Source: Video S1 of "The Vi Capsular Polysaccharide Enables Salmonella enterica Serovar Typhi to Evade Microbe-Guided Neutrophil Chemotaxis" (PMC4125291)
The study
The authors hold single neutrophils on micropipettes, bring bacteria near them, and film whether the cells respond chemotactically. They compare a gut commensal, Escherichia coli Nissle 1917, with Salmonella enterica serovars Typhimurium and Typhi, and vary the serum, the bacterial strain and the source of the neutrophil.

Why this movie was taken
It is the E. coli test with a human neutrophil in the presence of human serum (in the methods, Hank's Balanced Salt Solution with 10% autologous serum unless stated otherwise). An initially quiescent neutrophil is held by suction at the tip of a micropipette. Bacteria, immobilised by laser tweezers, are brought stepwise close to it. At the end the neutrophil is released by relieving the suction. It is a single-panel video micrograph; no fluorescent marker is described. No clock or scale bar is visible in the frames supplied, and the frame interval is not given; micropipettes had inner diameters of 2–3 µm.

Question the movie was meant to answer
Does a human neutrophil in serum respond to E. coli held near it without contact, and if so, how and where on the cell?

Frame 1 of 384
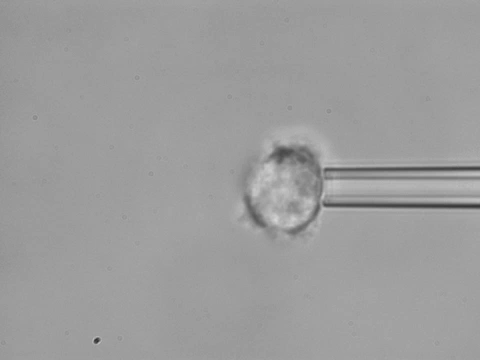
A single human neutrophil is poised to report whether it can sense bacteria from a distance. Suction holds it by a small patch at the pipette mouth, leaving most of its surface free and off any substrate, so a protrusion toward bacteria would reflect chemical sensing rather than crawling or adhesion. In other work, neutrophils detect attractants such as bacterial formyl peptides and C5a, a fragment released when serum complement is activated on microbes, through G-protein-coupled receptors. Where receptor occupancy is highest, Rac and Arp2/3-driven actin assembly pushes out a pseudopod, using membrane stored in surface folds. With serum present, *E. coli* could generate C5a as well as shed its own attractants; this movie alone cannot separate them.

For now the neutrophil is nearly round, with granular cytoplasm and no pseudopod, consistent with a largely quiescent, unpolarised cell. Its outline is not perfectly smooth, though: the fuzzy fringe, and a denser patch along one flank, are probably membrane folds or slight ruffling, partly out of focus. The small dark body two to three cell diameters away is probably a bacterium, though debris is possible. Nothing touches the free surface, so this is the baseline for any later response.

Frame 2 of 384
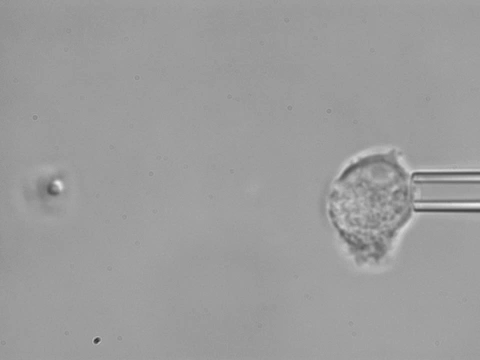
The neutrophil is not smoothly spherical and now shows a clear asymmetry: a blunt, ruffled bulge projects from one flank, and a small pointed fold sits on roughly the opposite side. The bulge is probably an actin-supported protrusion drawing on folded membrane. A small refractile body, probably the trapped *E. coli*, has appeared about three cell diameters away, beyond the free face opposite the pipette. The bulge points roughly perpendicular to it, and the facing membrane stays smoothly curved, so this is not yet evidence of directed sensing. Spontaneous ruffling, leftover activation from handling or another attractant source could explain it.

Cell and pipette have been repositioned and focus has sharpened, so the bulge may have formed since frame 1 or been hidden before; the cell could also have rotated. The dark body I took for a bacterium has stayed in exactly the same place among the fixed specks, so it is more likely debris.

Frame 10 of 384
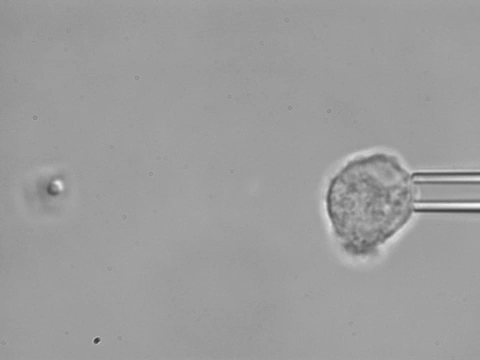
The neutrophil is drawing in its side bulge, with no comparable protrusion growing toward the trapped bacterium. The bulge shortens progressively and its neck broadens into the cell body, leaving a low, ruffled cap. The small fold on the opposite flank flattens over the same period. Protrusive actin is probably disassembling here while cortical tension, helped by myosin II, pulls the surface back toward a sphere and returns the slack membrane to fine folds.

The remaining cap sits slightly closer to the bacterium-facing side than the original bulge did. That could be early redirection of the protrusion, but uneven retraction or a slight rotation of the cell would look the same. The bacterium has stayed about three cell diameters away and the membrane facing it has no pseudopod, so there is still no clear directed response. The retraction favours pre-existing, transient activity over a stable front, although a collapsing rear knob from earlier polarisation remains possible.

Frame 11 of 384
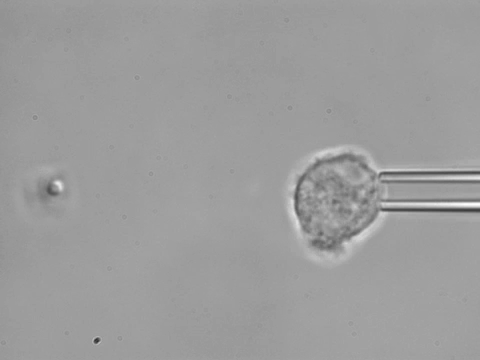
The neutrophil has been carried a step closer to the trapped bacterium and has not yet visibly responded. Cell and pipette advance together by a little over a third of a cell diameter, with the held patch unchanged at the pipette mouth, so this is the experimenter's approach rather than migration. The gap is now a little under three cell diameters.

If attractant is diffusing steadily from the bacterium, its concentration should fall roughly as one over distance, so this step would raise exposure at the near face only modestly, probably by about a tenth. The membrane there remains smoothly curved, without a pseudopod. Signal may still be below threshold, or actin assembly may need longer than one frame to show.

The ruffled cap persists on the side flank with little change in size or position. It is not turning clearly toward the bacterium, which weakens the earlier possibility of early redirection.

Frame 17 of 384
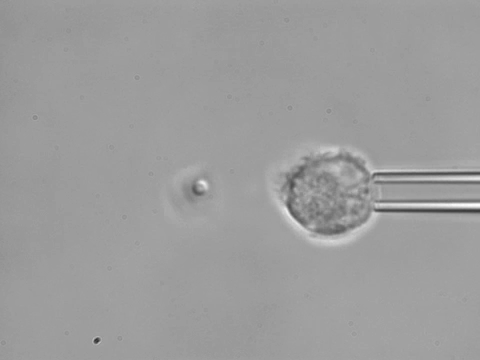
The neutrophil now shows its first sign of a directed response: its surface has begun to ruffle on the side facing the bacterium. The old side cap sank into the cell body first, leaving that flank nearly smooth while the bacterium was still distant. The experimenter then brought the bacterium from under three cell diameters to about one. As it closed in, the facing edge roughened, and a small, slightly off-axis fringe of folds now projects there, without contact.

With steady diffusion, exposure at the near face would have risen roughly two- to threefold, and the near-to-far difference across the cell would have steepened. Receptor signalling is probably starting local Rac- and Arp2/3-driven actin assembly there. The pale cytoplasmic patch near the pipette holds its place, arguing against rotation of the old cap to the front. However, folds also roughen an adjacent flank and appeared there before the approach, so spreading spontaneous ruffling remains possible until this front persists or grows.

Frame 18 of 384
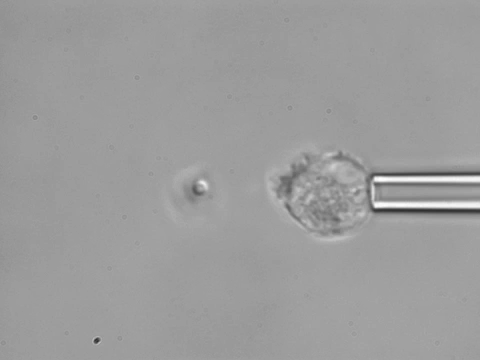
The neutrophil is keeping its ruffled front on the side facing the bacterium, which supports a directed response, though one frame cannot show that it is stable. Without contact, and with the gap still close to one cell diameter, dark, finger-like folds now stand out from the facing edge and its adjoining shoulder. The opposite shoulder of the facing side stays smooth, so the active zone is lopsided rather than centred on the bacterium. Rac- and Arp2/3-driven actin assembly is probably continuing there, biased perhaps by the cell's earlier asymmetry or by where its spare membrane lies.

How much the front has grown is uncertain: cell and pipette have shifted in focus while the bacterium has not, so the holder was probably moved vertically, exposing folds that were blurred before. A small pointed fold also remains on the flank nearer the pipette, so activity is not confined to the front. No smooth, extended pseudopod has formed yet.

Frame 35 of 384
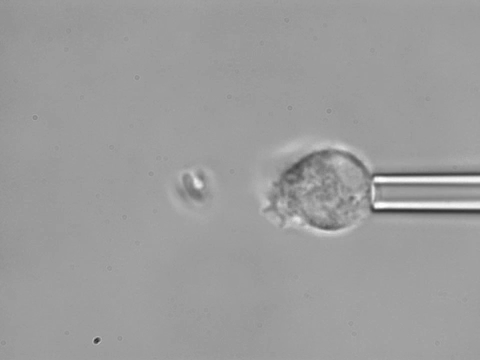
The neutrophil has concentrated its protrusion on the side facing the bacterium, which strengthens the case for directed sensing without contact. The scattered folds first gave way to a ruffled knob on a narrow neck, pointing almost straight at the *E. coli*. Its base then broadened into a cone merging with the cell body, while the other flanks smoothed and the pointed fold near the pipette disappeared. Rac- and Arp2/3-driven actin assembly is probably now confined to this front, with cortical tension limiting competing protrusions elsewhere.

The front persists but is not fixed: its spiky tip has swung across the bacterium's axis to the opposite shoulder, the one that was smooth before. The pale patch near the pipette stays put, so local assembly and retraction explain this better than whole-cell rotation. This makes a permanent bias toward the original shoulder less likely.

The trapped body now looks elongated or double, so a bacterium may have tilted or another joined it; the latter could strengthen the attractant source.

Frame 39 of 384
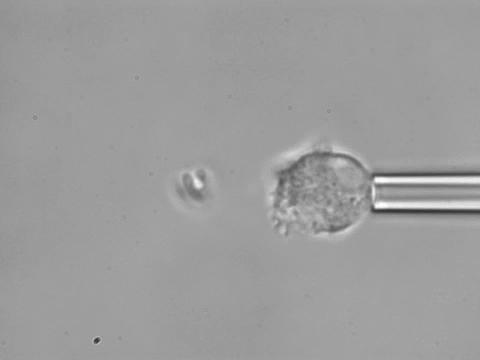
The neutrophil is spreading its protrusion into a broad, ruffled front across the half facing the bacterium, without contact. At matching focus, the tapered cone has become a blunt face spanning both shoulders, with its old tip partly drawn back and small fingers now splayed along the edge. As the pipette holder was moved vertically, other levels of the cell came into view: deep folds cover much of the bacterium-facing half and end at a ridge on one flank, while the pipette-side half stays comparatively smooth.

That front-to-back contrast supports polarised sensing. Rac- and Arp2/3-driven actin is probably assembling at many sites across the exposed half, with no single pseudopod yet dominating; the shallow gradient from a nearby but spread source could favour this. The ridge corrects my earlier view that activity was confined to the cone, since a single focal plane hid part of it. The vertical movement could also have changed local exposure slightly, so its contribution to the broadening is uncertain.

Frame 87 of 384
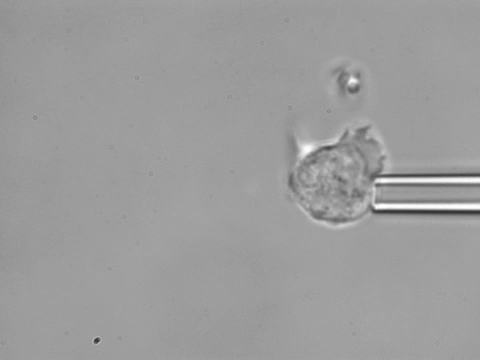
The neutrophil is re-aiming its protrusion at the relocated bacteria, the strongest evidence so far for directed sensing without contact. The earlier broad front first shrank and slid sideways, leaving the facing side almost smooth and a thin fringe on one flank near the pipette, all while the *E. coli* still sat in its old place. The experimenter then moved the *E. coli* to the other flank, about a quarter turn around the cell, and brought it to roughly half a cell diameter away. The fringe, now on the side opposite the bacteria, nevertheless swelled into a large ruffled lobe. That lobe shrank as ruffling appeared on the pipette-opposed side and then the bacteria-facing shoulder, where a thin flap emerged near the pipette and grew into a jagged sheet leaning toward the bacteria. The opposite flank is now smooth.

Because the wrong-side lobe grew from a front that had already drifted there, the lag suggests local memory, perhaps persistent Rac and actin activity, that receptor signalling had to override. The drift also shows that a front can wander off a source that is not moving. Ruffles may have travelled around the cortex while the flap formed anew. A blurred fold on the other shoulder shows competition continues. The pale patch stayed near the pipette until the flap appeared but is now unclear, so some late rotation is possible.

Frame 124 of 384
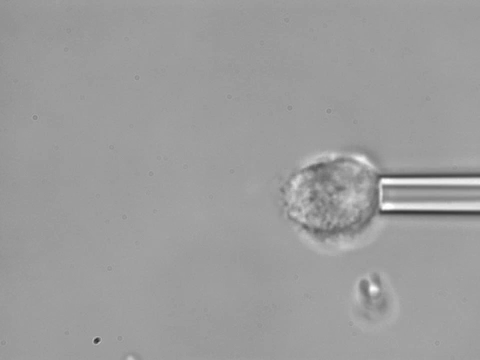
The neutrophil has built and dismantled a large front and is now reorganising as the bacteria are moved around it. The jagged flap first grew into a broad pseudopod toward the *E. coli*, stretching the cell without contact and strengthening the earlier case for re-aiming. Its tip then drifted past the bacteria's axis, away from the pipette, so aiming is approximate.

Both halves of the next change began before the experimenter moved the source: ruffling appeared on the pipette-opposed flank, and the pseudopod was already shortening or tilting out of focus. As the bacteria left, the pseudopod shrank further to a small point and the ruffling became a lobe, already leaning toward where they were next brought. Their later alignment is therefore not clean evidence of steering, and the retraction cannot be put down simply to loss of stimulus. The new region may instead have competed with the old one for actin or membrane, with the departing source finishing the collapse.

The bacteria now lie beside the opposite flank, about half a cell diameter away. The lobe has collapsed to a fringe, and a low, rough margin faces the bacteria, possibly an incipient front, though defocus blurs it. Cortical tension is probably rounding the cell as Rac- and Arp2/3-driven assembly wanes. The pale cytoplasm stays near the pipette, arguing against wholesale rotation.

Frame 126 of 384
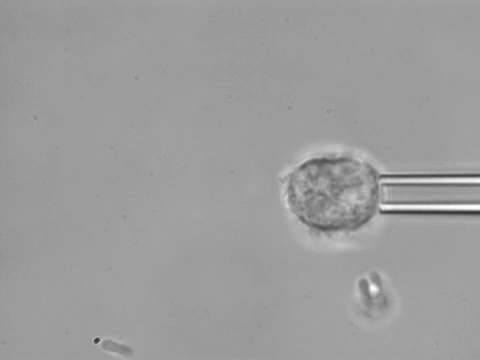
The neutrophil remains rounded, with no established pseudopod toward the trapped bacteria half a cell diameter away. The holder passed through different heights over these few frames, so most of the apparent change in its surface is a change of focal level. At the level now in view, the bacterium-facing flank is mostly smooth with a few short folds, so the low margin I suggested as an incipient front was partly blur. A faint band just beyond that flank, however, may be a ruffle lying out of focus. The old front survives only as a small pointed fold on the pipette-opposed side. Actin assembly on the new side is probably still weak or only beginning.

The trapped body now resolves more clearly into two side-by-side rods, supporting the idea that a second bacterium joined it. A free rod, probably another *E. coli*, has also drifted into view, but at over two cell diameters it should add little to the nearby attractant source.

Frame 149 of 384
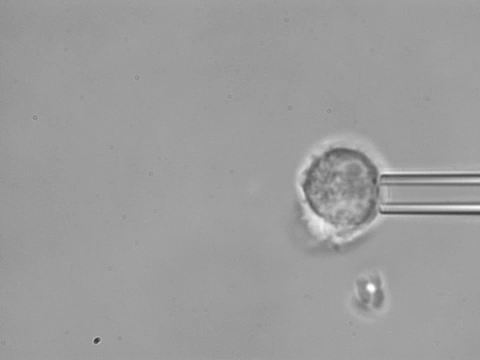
The neutrophil has built a new front toward the relocated bacteria while they and the pipette stayed still, which makes this cleaner evidence of directed sensing than the previous turn. It first rounded up as the old fold on the pipette-opposed side disappeared, leaving the bacterium-facing flank nearly smooth. The faint band beyond that flank also vanished, so it was not a stable early front. A thin ruffled rim then arose along the facing flank and adjoining pipette-opposed shoulder, and thickened quickly into a pleated sheet without contact.

The rounding suggests the old actin front had to weaken before sustained receptor stimulation could establish Rac- and Arp2/3-driven assembly here. The new front still leans toward the pipette-opposed shoulder, but its leading folds have shifted closer to the bacteria's axis. Small folds on the far flank have mostly faded, consistent with one front winning. The pale patch is no longer a clear landmark, so some internal rearrangement or rotation is possible.

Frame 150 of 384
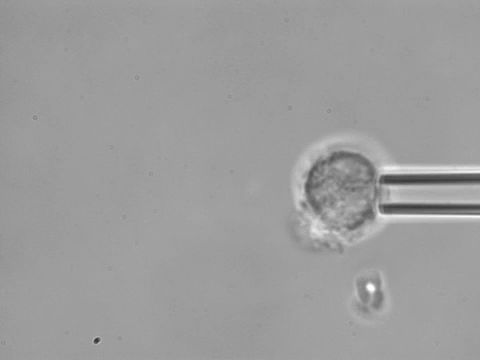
The neutrophil is holding its new front toward the bacteria, and growth cannot be judged over this single step. The holder has shifted vertically while the trapped rods stay unchanged, so a different level of the cell has come into view and most of the apparent change is focus.

The front is still there at this level, so it is probably a folded, three-dimensional ruffle rather than one thin sheet. Small dark knobs and ridges now stand out along its outer edge, likely the tips of actin-supported folds. They still centre on the bacteria-facing flank and the pipette-opposed shoulder, without contact, so the off-axis lean remains. The far flank is only slightly rough, with no competing protrusion.

The rounded body inside the cell near the pipette, perhaps a nuclear lobe or vacuole, is no longer distinct, which the focal change alone could explain.

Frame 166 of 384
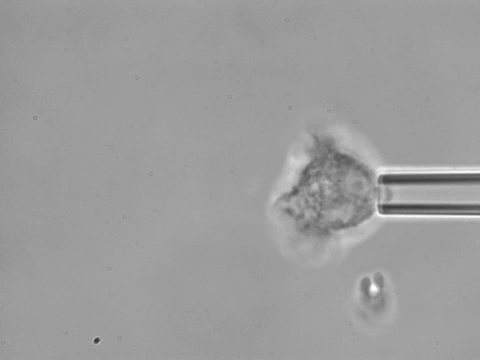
The neutrophil's front is spreading sideways rather than holding a single aim, although the trapped bacteria and pipette stay put. The pleated sheet first merged broadly with the cell body, stretching it toward the bacteria-facing and pipette-opposed sides. Ruffling then extended along the pipette-opposed face to the far flank. The cell now tapers to a point away from the pipette, with a second, spiky fold on the flank opposite the bacteria. Toward them, only a blurred veil remains at this level, so that part may have thinned or moved out of focus rather than retracted.

Rac- and Arp2/3-driven assembly is probably propagating laterally into neighbouring cortex, perhaps because attractant stimulates much of the surface while the gradient across it stays shallow. The rounded internal body is distinct again near the pipette and has shifted only slightly, so rotation alone cannot explain the spread. My earlier reading that one front was winning was premature: activation is robust, but its aim remains loose.

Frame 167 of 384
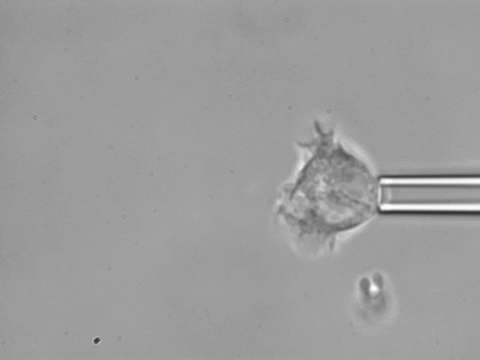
The neutrophil is keeping two active regions, one on the bacteria-facing side and one on the opposite flank. The holder has shifted vertically while the trapped rods look unchanged, so this step mainly shows another level of the cell and gives no measure of growth.

Toward the bacteria, the blurred veil now resolves into a thin, pale sheet edged by dark folds, with one short finger on the side nearest the rods. That favours the veil having been out of focus rather than retracted, so the directed front survives, though most of it still leans toward the pipette-opposed shoulder. The opposite fold proves to be a cluster of slender, branching spikes, probably supported by actin bundles or the remains of a ruffle being drawn back. Its sharpness confirms a real competing protrusion but cannot show whether it is growing.

The flanks next to the pipette stay smooth, so activation is widespread but not uniform. The rounded internal body is indistinct again, probably because of focus.

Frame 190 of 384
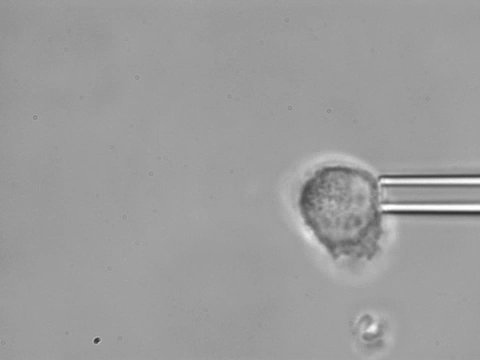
The neutrophil has abandoned both competing protrusions and built a new front facing the bacteria, strong evidence that it can re-aim without contact. The opposite spikes first merged into a low ruffle, and the other front drifted toward the pipette-opposed side. Both then collapsed quickly, leaving a nearly round cell with a small fading knob. So the directed front I described as surviving was short-lived.

With the bacteria still in place, folds arose on the flank between the pipette and the bacteria, about a quarter turn from that knob, and thickened into a blunt, ruffled protrusion. The pale cytoplasm stayed near the pipette, favouring new Rac- and Arp2/3-driven assembly over rotation of the old front. Loss of the rival fronts may have freed actin and membrane, or lowered tension-based inhibition.

The bacteria were drawn back only after this front appeared, from about a quarter to over half a cell diameter away. As they moved, the pair became a cluster of at least three bodies, so another rod was probably swept into the trap, strengthening the source while its distance grew. The front still points at them, but its growth may partly reflect momentum from earlier signalling.

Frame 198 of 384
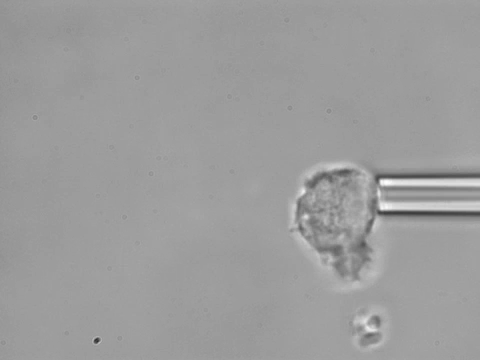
The neutrophil is gathering its broad new front into a narrower pseudopod aimed at the bacteria, still without contact. Two prongs first stood out along the front's edge, then drew together into one ruffled, tapering protrusion on a distinct neck, while the pipette-side flank smoothed. At one matching focal level the tip advanced by about a quarter of a cell diameter, but at another by much less, so reshaping is clearer than overall growth. Rac- and Arp2/3-driven assembly is probably concentrating toward the tip while cortical tension tightens the base and neighbouring membrane.

The bacteria stay in place, merely reorienting in the trap, and the tip points almost straight at them. Continued extension at the greater distance suggests ongoing receptor signalling, although persistence of the established actin front could still contribute.

Small spikes and a slight bulge now roughen the pipette-opposed flank, where the margin was smoother at similar focus. This may be the start of a weak competing region, so the front leads but does not yet monopolise activity.

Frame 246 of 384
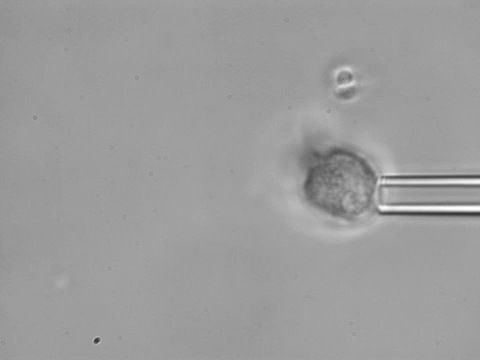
The neutrophil has reversed its response again, dismantling the old pseudopod and raising a new front toward the bacteria, now beside the opposite flank. As the bacteria began to leave, a blurred wing split off sideways from the base of the old pseudopod and drew out into a pointed cone, while the pseudopod itself shrank to a stub and bulge. The cone then swung up onto the pipette-opposed flank. It arose apart from the small spikes already there and about when the source set off, so it was probably a sideways branch of the old front rather than a response to the passing bacteria, though they may have drawn it along.

Both protrusions withdrew before folds arose on the bacteria-facing side and gathered into a spiky, non-contacting tuft. Loss of local stimulation probably helped the old actin front collapse, while receptor signalling started Rac- and Arp2/3-driven assembly on the opposite cortex. The pale region stayed near the pipette meanwhile, arguing against the cell simply swinging its old front around.

The bacteria were drawn back from about one-third to two-thirds of a cell diameter as the tuft formed. The front now leans toward the pipette-opposed shoulder, so its aim is approximate; vertical repositioning blurs it, leaving further growth uncertain.

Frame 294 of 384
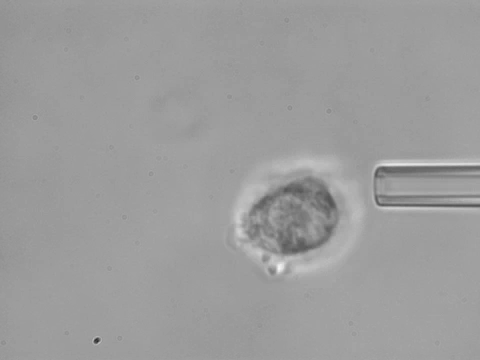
The neutrophil has moved from sensing at a distance to handling bacteria at its surface, and is now free of the pipette. The experimenter first brought the trapped *E. coli* up to the tuft, where the cluster broke apart; several blurred bodies stayed beside that flank, out of focus, while the beam pulled back and gathered more rods. These were carried to the pipette-opposed side, nearly three cell diameters away. There the cell raised only a small point.

The cluster was then moved in a single step to the edge of the cell, probably touching it, and spread out before the facing membrane. A ruffled cone grew out to meet it within two or three frames, and the rods there could no longer be told apart from the cell. One bright body stayed in the trap and was drawn away, while the cone sent out a long, thin tip. Close-range signalling, perhaps with receptors binding serum-coated bacteria, probably drove this Rac- and Arp2/3-dependent growth, so it is not evidence of sensing at long range. Whether those rods were engulfed, held or hidden by focus is unresolved.

The long tip then shortened, leaving a rounded body with veil-like ruffles around the pipette-opposed shoulder and adjoining flank. After release the cell is elongated, with a small group of bodies at its edge, probably bacteria, though these could have been carried over rather than trapped. Ejection flow or settling could explain its displacement of about half a diameter, so this is not yet evidence of crawling.

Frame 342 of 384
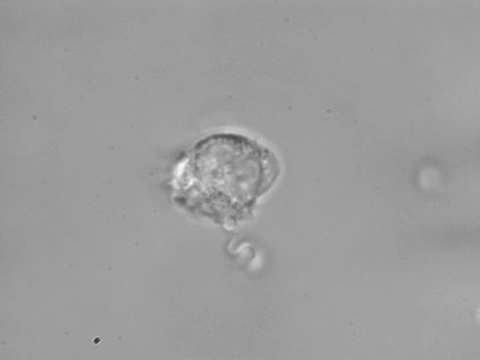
The free neutrophil is carrying bacteria and probably holds one at its edge, without visibly engulfing it. Just after release, a clump of four or more rods, some in a short chain, lay over the cell at a different height and shifted across the field with it, first beside the face that had been toward the pipette and then across to the far side. Most of the clump was then drawn clear of the cell as a stack of about three rods or more. A small round body, perhaps a rod seen end-on, stays at the ruffled edge nearest that stack. Receptors for serum-coated bacteria could hold it there, although a rounded membrane fold could look similar.

The cell kept changing shape meanwhile. Tapered projections came and went while it was far from focus, then a spiky lobe extended away from the former pipette, roughly a quarter turn from the stack. That lobe has since shortened to a ruffled cap, and folds continue along the bacteria-facing margin. Rac- and Arp2/3-driven actin is probably still active there, but aimed loosely.

A smooth, granule-free bulge has appeared on the side toward the former pipette. It could be a bleb, where membrane has lifted off the cortex, or a new lamella. The cell first travelled with the clump, by flow, towing through the trapped rods or movement of the stage, and has shifted only about a fifth of a diameter recently, so crawling remains unproven.

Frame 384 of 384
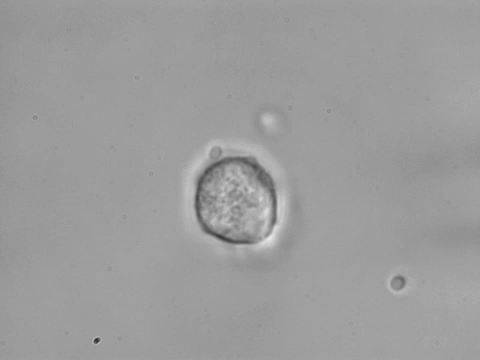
The freed neutrophil has probably captured the nearby stack of bacteria, but at least some still sit at its surface. It first sent a short ruffled protrusion to them as the gap closed, partly because they shifted toward the cell. That protrusion then broadened into a lobe reaching their position, with two bright bodies at its edge. Later, at another focal level, two small bodies again stood out on the lobe's flank toward the former pipette, pressed against the ruffles and staying with them. They may belong to the same stack or have arrived since, as other rods drifted past. Serum opsonins such as C3b could engage complement receptors here, turning an actin-driven chemotactic front into a phagocytic cup, but no closed phagosome is resolved.

The smooth bulge vanished as this lobe grew, so it was transient. The cell body has moved roughly a third of a diameter toward the capture site, consistent with pulling itself forward, though drift remains possible.

The final smooth outline does not show a return to rest: ruffling persisted at another focal level shortly before, and a blurred glow remains on that flank. A small round body on the opposite margin, there for much of this interval, may be another bacterium or a membrane knob.

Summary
A neutrophil converts uneven receptor occupancy across its surface into local Rac- and Arp2/3-driven actin assembly, while cortical tension draws unstimulated regions back toward a sphere. This mechanism is known from other work; the movie shows only shape. No frame interval is given, so times are frame numbers.

The cell began nearly round with a transient side bulge that withdrew by frame 17. When the *E. coli* was about one cell diameter away, ruffles arose on the facing side (frames 17–18) and became a front (frames 35–39). As the bacteria were moved around it, the cell repeatedly dismantled old fronts and built new ones: on one flank by frame 87, on the opposite flank by frame 149, on the latter again by frame 190 after a spell of competing fronts (frames 166–167), and back on the first flank by about frame 240. Bacteria were then brought right up to the cell, at frame 248 and again at frames 265–267, where a long cone grew out to meet them. The cell was released between frames 293 and 294, carrying or accompanied by rods; by frame 384 it had probably captured some, though engulfment is unresolved.

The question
The movie answers most of this. The human neutrophil does respond without contact, by ruffling and extending pseudopods from cortex near the bacteria. Frames 17–18 and 35 show the first response, and frames 87, 149 and 187–190 show re-aiming. The fronts at frames 149 and 187 are the cleanest because bacteria and pipette stayed put while each formed on a nearly round cell; the second also points most directly at them. From frame 248 on, probable contact means protrusions no longer test sensing at a distance. Aim was loose: fronts leaned off-axis, wandered or competed (frames 44–50, 124, 166–167), and the cell was not fully quiescent at the start. In the companion movie with heat-inactivated serum (Video S4), another neutrophil stayed round and smooth with *E. coli* at similar distances and even at its edge, which points to a heat-sensitive serum component. Related work with fungal particles found the same loss of chemotaxis and attributed it to complement, presumably C5a (PMC3551912). One cell per condition, with no C5a measured, cannot prove that here.

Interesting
First, fronts usually collapsed toward a rounded cell before a new one was established (frames 124–149, 167–190, 198–246). Old fronts may inhibit new ones through membrane tension or shared actin regulators. I am moderately confident of the pattern, not the cause. Imaging Rac activity while measuring tension with a second pipette would test it.

Second, fronts drifted, split or began to shrink while the bacteria stayed put (frames 44–49, 104–107, 149–167). Actin waves in an excitable cortex, or a shallow gradient that nearly saturates receptors, could explain this. I am fairly sure of the drift, despite focus changes. A pipette delivering defined C5a gradients, with labelled actin, could separate them.

Third, the first front grew while the trap seemed to hold one small body (frames 17–30), before two were visible. A model of the C5a cloud predicts that a lone *E. coli* is barely, if at all, detectable without contact, and its authors report needing clusters (PMC5445147). More rods may have been stacked out of sight along the beam, or this cell was unusually sensitive, perhaps already primed. My confidence is low; counting fluorescent bacteria in three dimensions while adding them one at a time would test it.

